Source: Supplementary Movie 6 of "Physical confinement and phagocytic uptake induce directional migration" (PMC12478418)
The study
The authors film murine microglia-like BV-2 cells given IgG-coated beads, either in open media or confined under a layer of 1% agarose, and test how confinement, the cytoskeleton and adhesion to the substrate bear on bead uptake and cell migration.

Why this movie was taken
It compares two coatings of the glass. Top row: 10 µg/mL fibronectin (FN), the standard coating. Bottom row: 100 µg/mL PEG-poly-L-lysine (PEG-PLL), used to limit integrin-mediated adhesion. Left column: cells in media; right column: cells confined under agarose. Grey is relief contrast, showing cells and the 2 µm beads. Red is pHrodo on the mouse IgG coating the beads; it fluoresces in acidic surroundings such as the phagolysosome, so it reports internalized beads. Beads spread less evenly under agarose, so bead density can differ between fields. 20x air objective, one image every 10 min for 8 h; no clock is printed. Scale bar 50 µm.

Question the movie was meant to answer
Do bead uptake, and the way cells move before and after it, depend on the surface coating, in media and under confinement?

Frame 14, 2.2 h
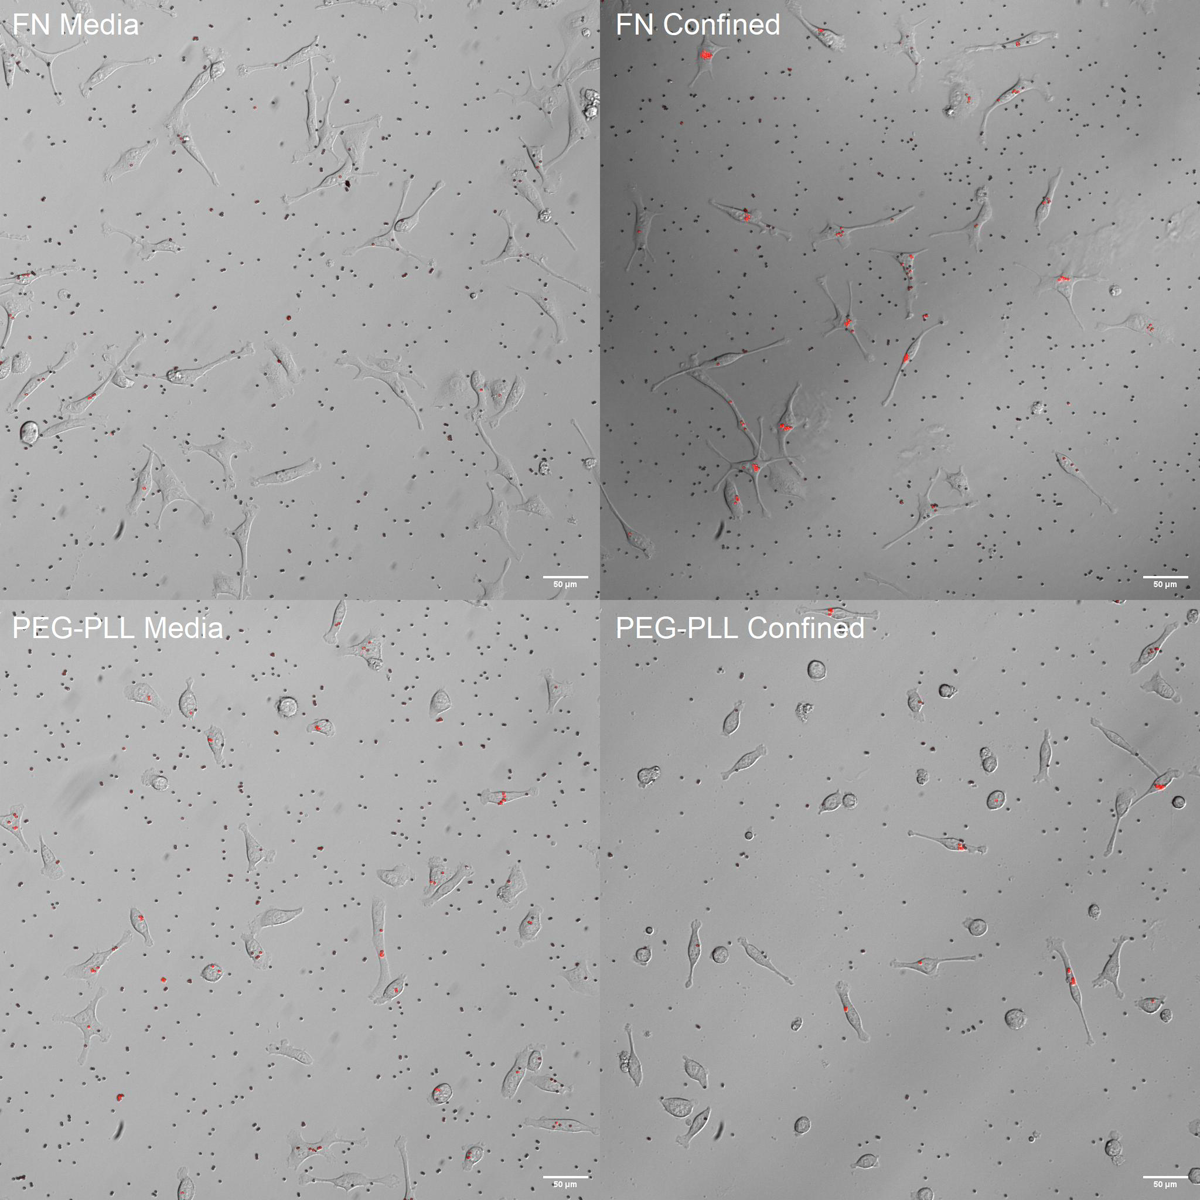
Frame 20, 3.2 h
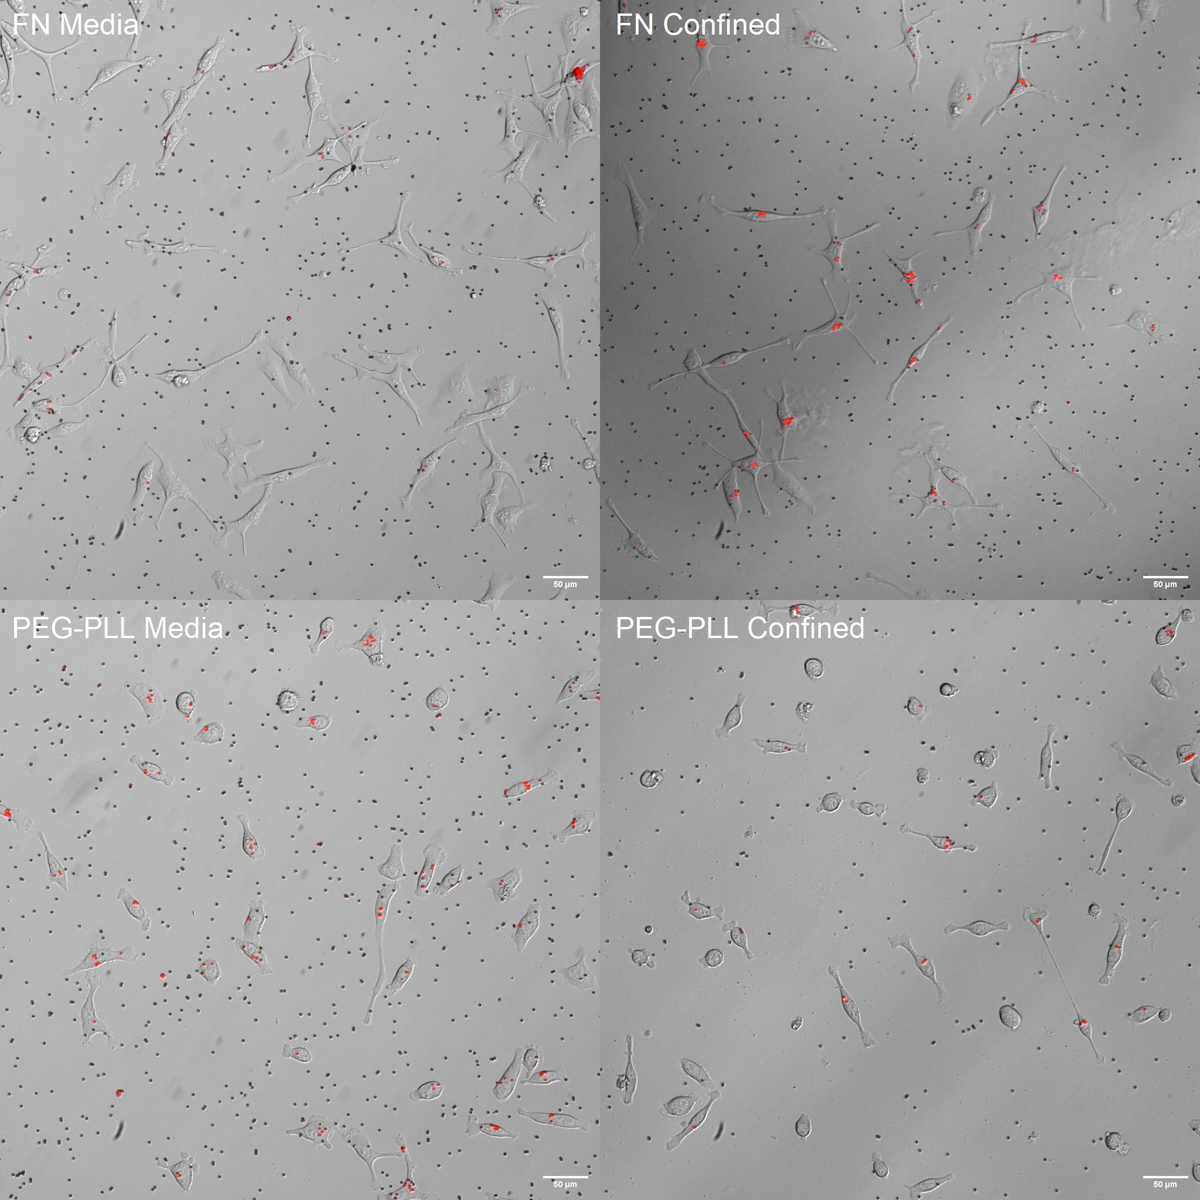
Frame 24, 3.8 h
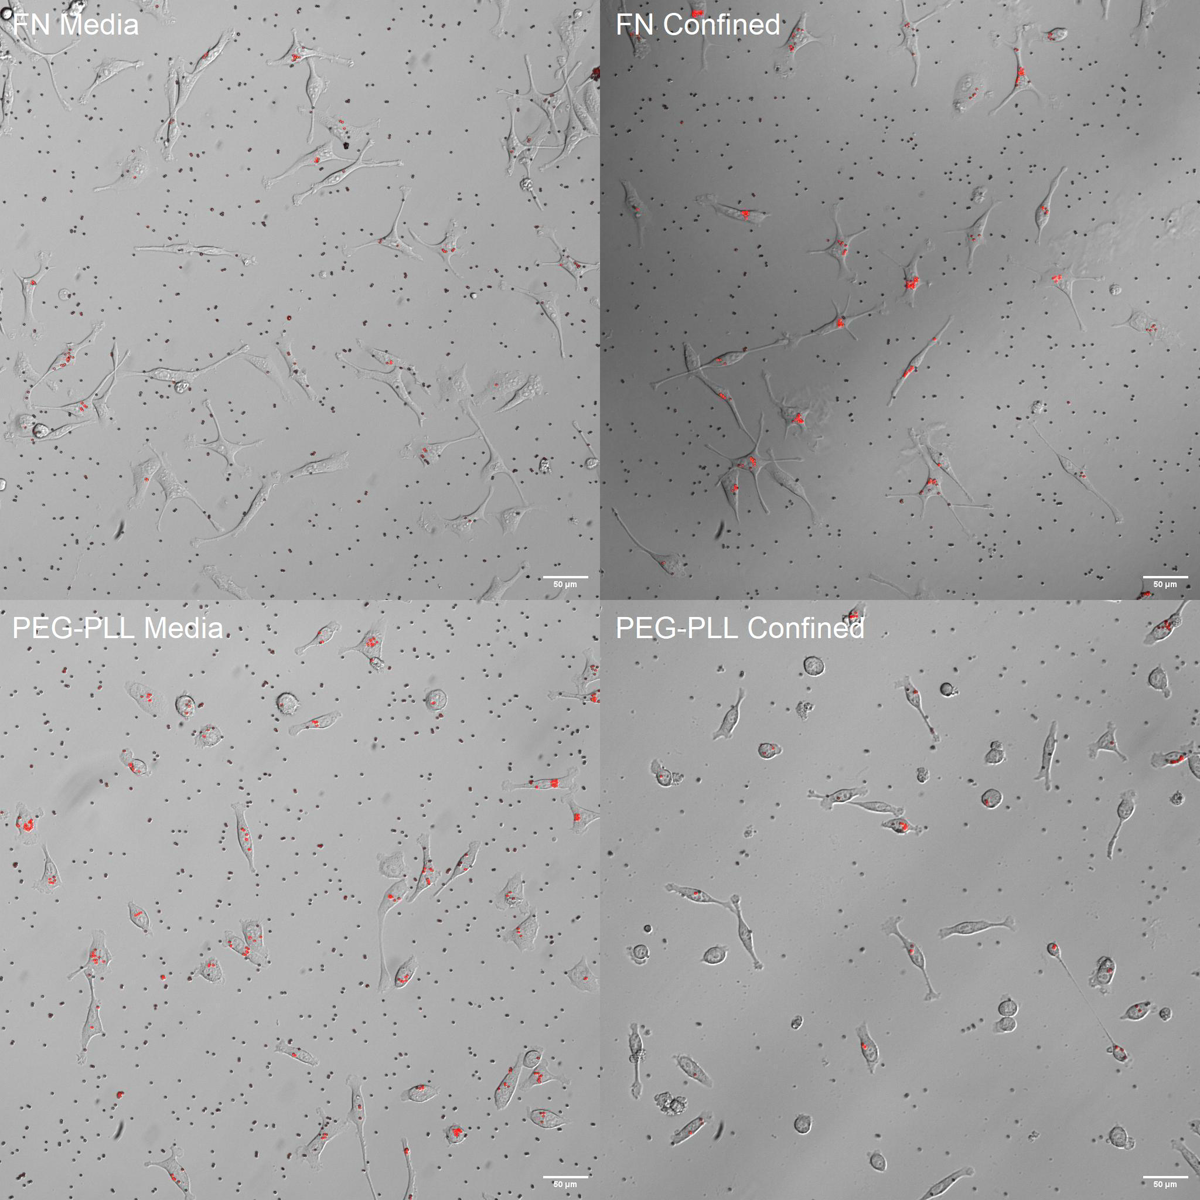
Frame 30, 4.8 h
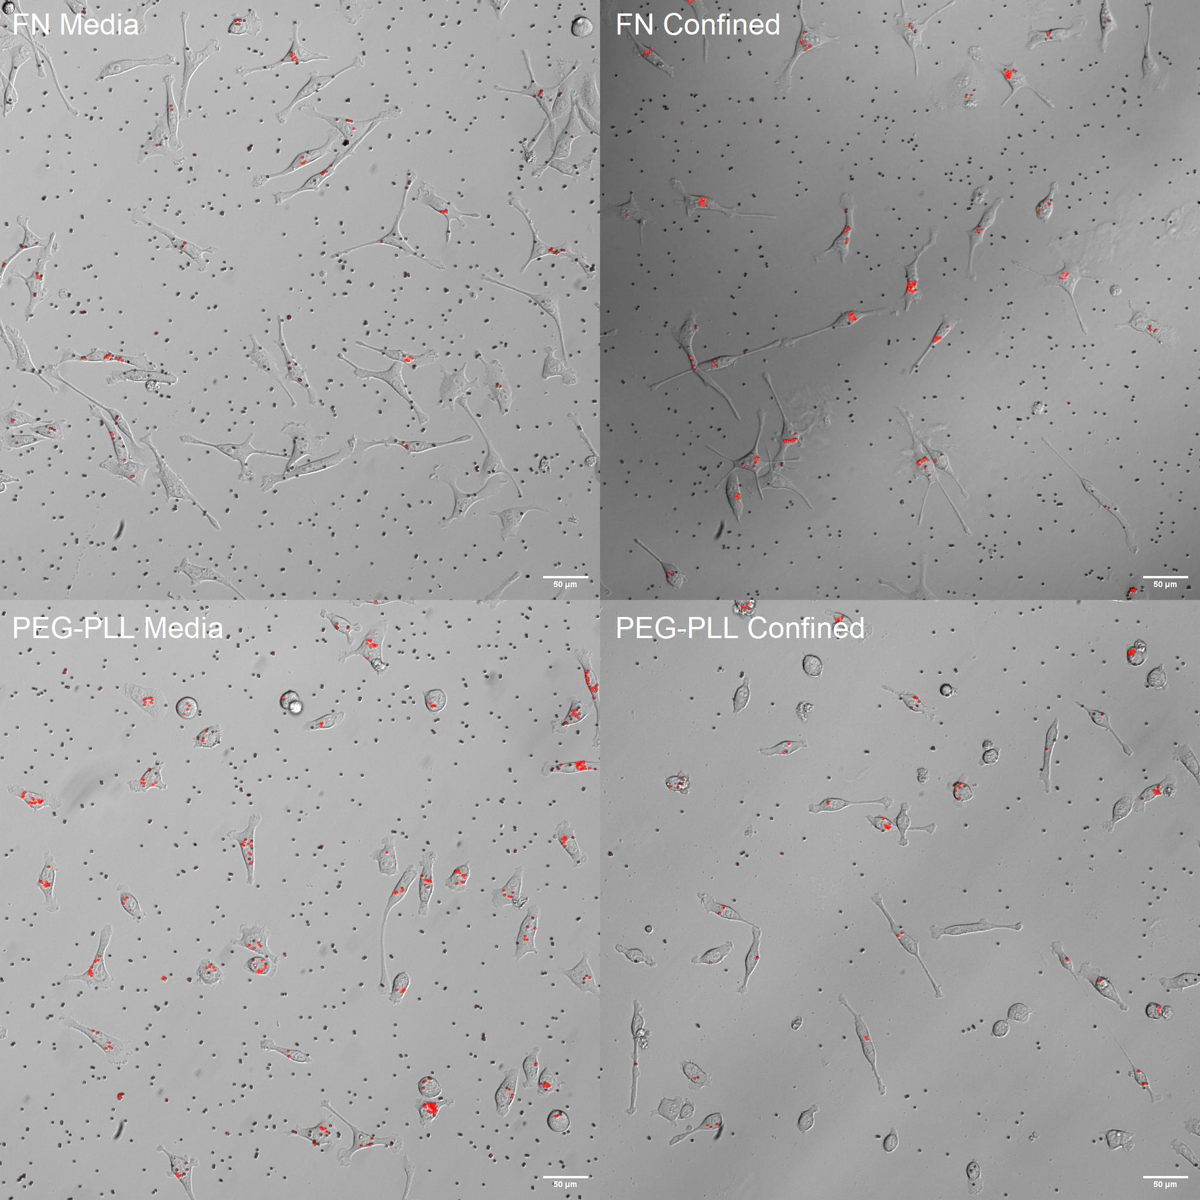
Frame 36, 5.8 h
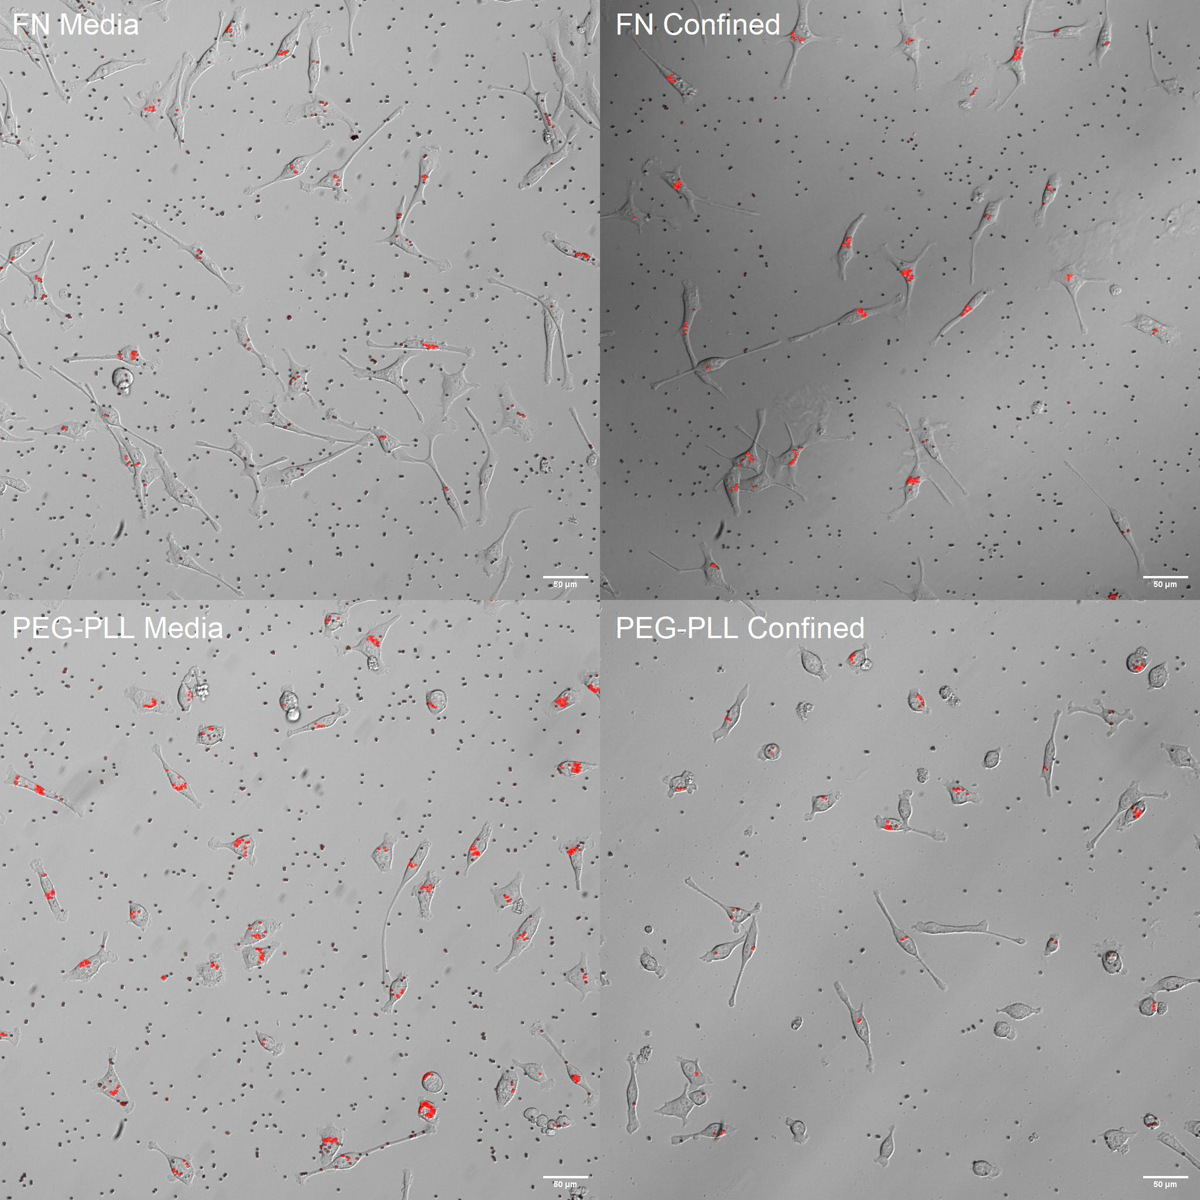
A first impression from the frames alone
One weakly gripped cell under agarose pulls itself into two loaded, persisting pieces. Its ends advance oppositely, each with phagosomes. The cell between thins to a strand that lasts until about 5.2 h, then both bodies round up and persist. No preceding mitotic rounding or blebbing is seen. Rupture of cells with unretracted competing fronts is reported in dendritic cells [PMC7265309]; seeing it in a microglia-like cell with little integrin grip would extend that. If one piece has no nucleus, it would be a moving, acidified cytoplast. A late post-mitotic bridge from a division before imaging remains possible.

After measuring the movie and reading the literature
A bead-loaded microglia-like cell tears in two
One crawling microglia-like cell that had swallowed beads grew a second front from its tail, stretched into two bodies joined by a thread for about two and a half hours, and snapped into two lasting bead-carrying pieces, one of which may have no nucleus.

What could not be tested comes first. There is no nuclear, membrane or traction marker, a texture measure meant to find nuclei failed its own control, and the case is one cell. Its cause, its frequency and the nuclear content of each piece remain open.

The event itself is real. In the PEG-PLL confined field a single spindle-shaped cell crawls down, trailing a thin tail, in frames 1-10. At frame 11 a ruffle appears on the tail, and by frames 12-14 the tail is a broad lamella crawling up while the old front keeps crawling down; the acidified beads are shared between the two. The middle thins to a strand. The bead clusters separate from 60 to 181 um, recoil to about 130, part again to 178, and at frame 33 (5.3 h) lie 214 um apart with the strand gone and both bodies rounded. The recoil suggests a tether under tension (inference).

The lower piece later elongates again. The upper piece, about 13-14 um across against 18-22 um for most round cells, keeps its beads, makes stubby protrusions and ends 30 um from where it was released, 2.7 h later.

The strongest rival is a late bridge between daughter cells. A further screen found just such a bridge in the Water media panel of movie 5: division at frames 23-25, then a stretched bridge that snaps 2.5 h later. A thread that snaps therefore does not rule out division. What separates the two cases is that both daughters there are visible throughout, whereas the index cell shows one body for 1.5 h before a second grows from its thin tail.

By eye, the only nucleus-like oval stays with the lower piece and the upper half is a smooth sheet, so the upper piece is more likely than not anucleate. It holds roughly 40% of the combined volume, which is large for a fragment, and a hidden nucleus is not excluded.

Weak grip is not supported as the cause. No other tearing of a non-dividing cell was found in 22 panels of six movies, screened at sampled frames. A loaded lobe drawn out on a strand, not seen to sever, occurs in a DMSO confined field.

The source paper reports only population averages (Figure 5E-H, Supplementary Figure 3H-I). Rupture of dendritic cells by competing protrusions into motile cytoplasts is published for drug-treated or Lfc-deficient cells, and an anucleate zymosan-bearing monocyte piece after cutting by a neutrophil. What is left as new is one undrugged microglia-like cell doing it alone: a clear but single case of a known kind.

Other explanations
1) Late post-mitotic bridge (0.12). For: a real one in media-5 Water media looks much alike: rounding at frame 23, division at 25, daughters crawl apart on a thinning bridge, snapping at frames 40-41, 2.5 h later. So a long thread that snaps is not itself evidence against division. Against: there both daughter bodies are visible throughout; in the index cell frames 1-10 (1.5 h) show one body and a tail too thin for a sister, and the second body grows from that tail. Another division in the same field gives adjacent daughters (frames 20-31). 2) Binucleate cell splitting into two nucleated cells (0.06): no second nucleus seen, not excluded. 3) Two overlapping cells drawing apart (0.03): continuous outline from frame 1 and a shared phagosome cluster argue against. 4) A neighbour helping to cut the strand (contributory, about 0.1): it touches the strand in frames 25-31, but thinning came before and severing later. 5) Artefact (under 0.02): fixed beads do not jump at 32-33; focus shifts are at frames 3 and 6.

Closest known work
Nearest: PMC7265309 (opened): dendritic cells with competing protrusions rupture into motile pieces after nocodazole, and into 'migratory cytoplasts' in more than 25% of Lfc-/- cells. Same: competing fronts, loss of coherence, pieces that persist. Differs: rupture in their path-choice assay was seen only in drug-treated or Lfc-/- cells; here an undrugged, bead-loaded BV-2 cell under flat agarose. Their PEG surface relieved over-elongation, which speaks against weak grip as cause. PMC3694118 (opened): zymosan-loaded monocyte transected by a neutrophil into a motile nucleated part and an anucleate part with zymosan; it discusses motile cytokineplasts. Differs: another cell cuts. PMC2645504 (abstract only): model of cytofission and fragmentation. PMC12341899 (abstract only): migration of enucleated cells. Left as new: one undrugged microglia-like cell doing this alone and sharing out its phagosomes.

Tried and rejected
Texture segmentation of piece areas merged halos and neighbours, not used. Circle fits failed in some frames. Texture test for nuclei failed its control. Candidate second cases: PEG-PLL media near (390,900), a long-tailed cell beside a separate cell; PEG-PLL media near (400,1100), a long arm that withdrew (both); media-5 Water media near (390,200), severing of a post-mitotic bridge. Sampling every 4-8 frames would catch a strand lasting 15 frames but could miss short events; strands in crowded fields are easy to overlook, and cells per panel were not counted. Six literature searches, matching titles and abstracts only, found no microglial case; weak evidence of absence.

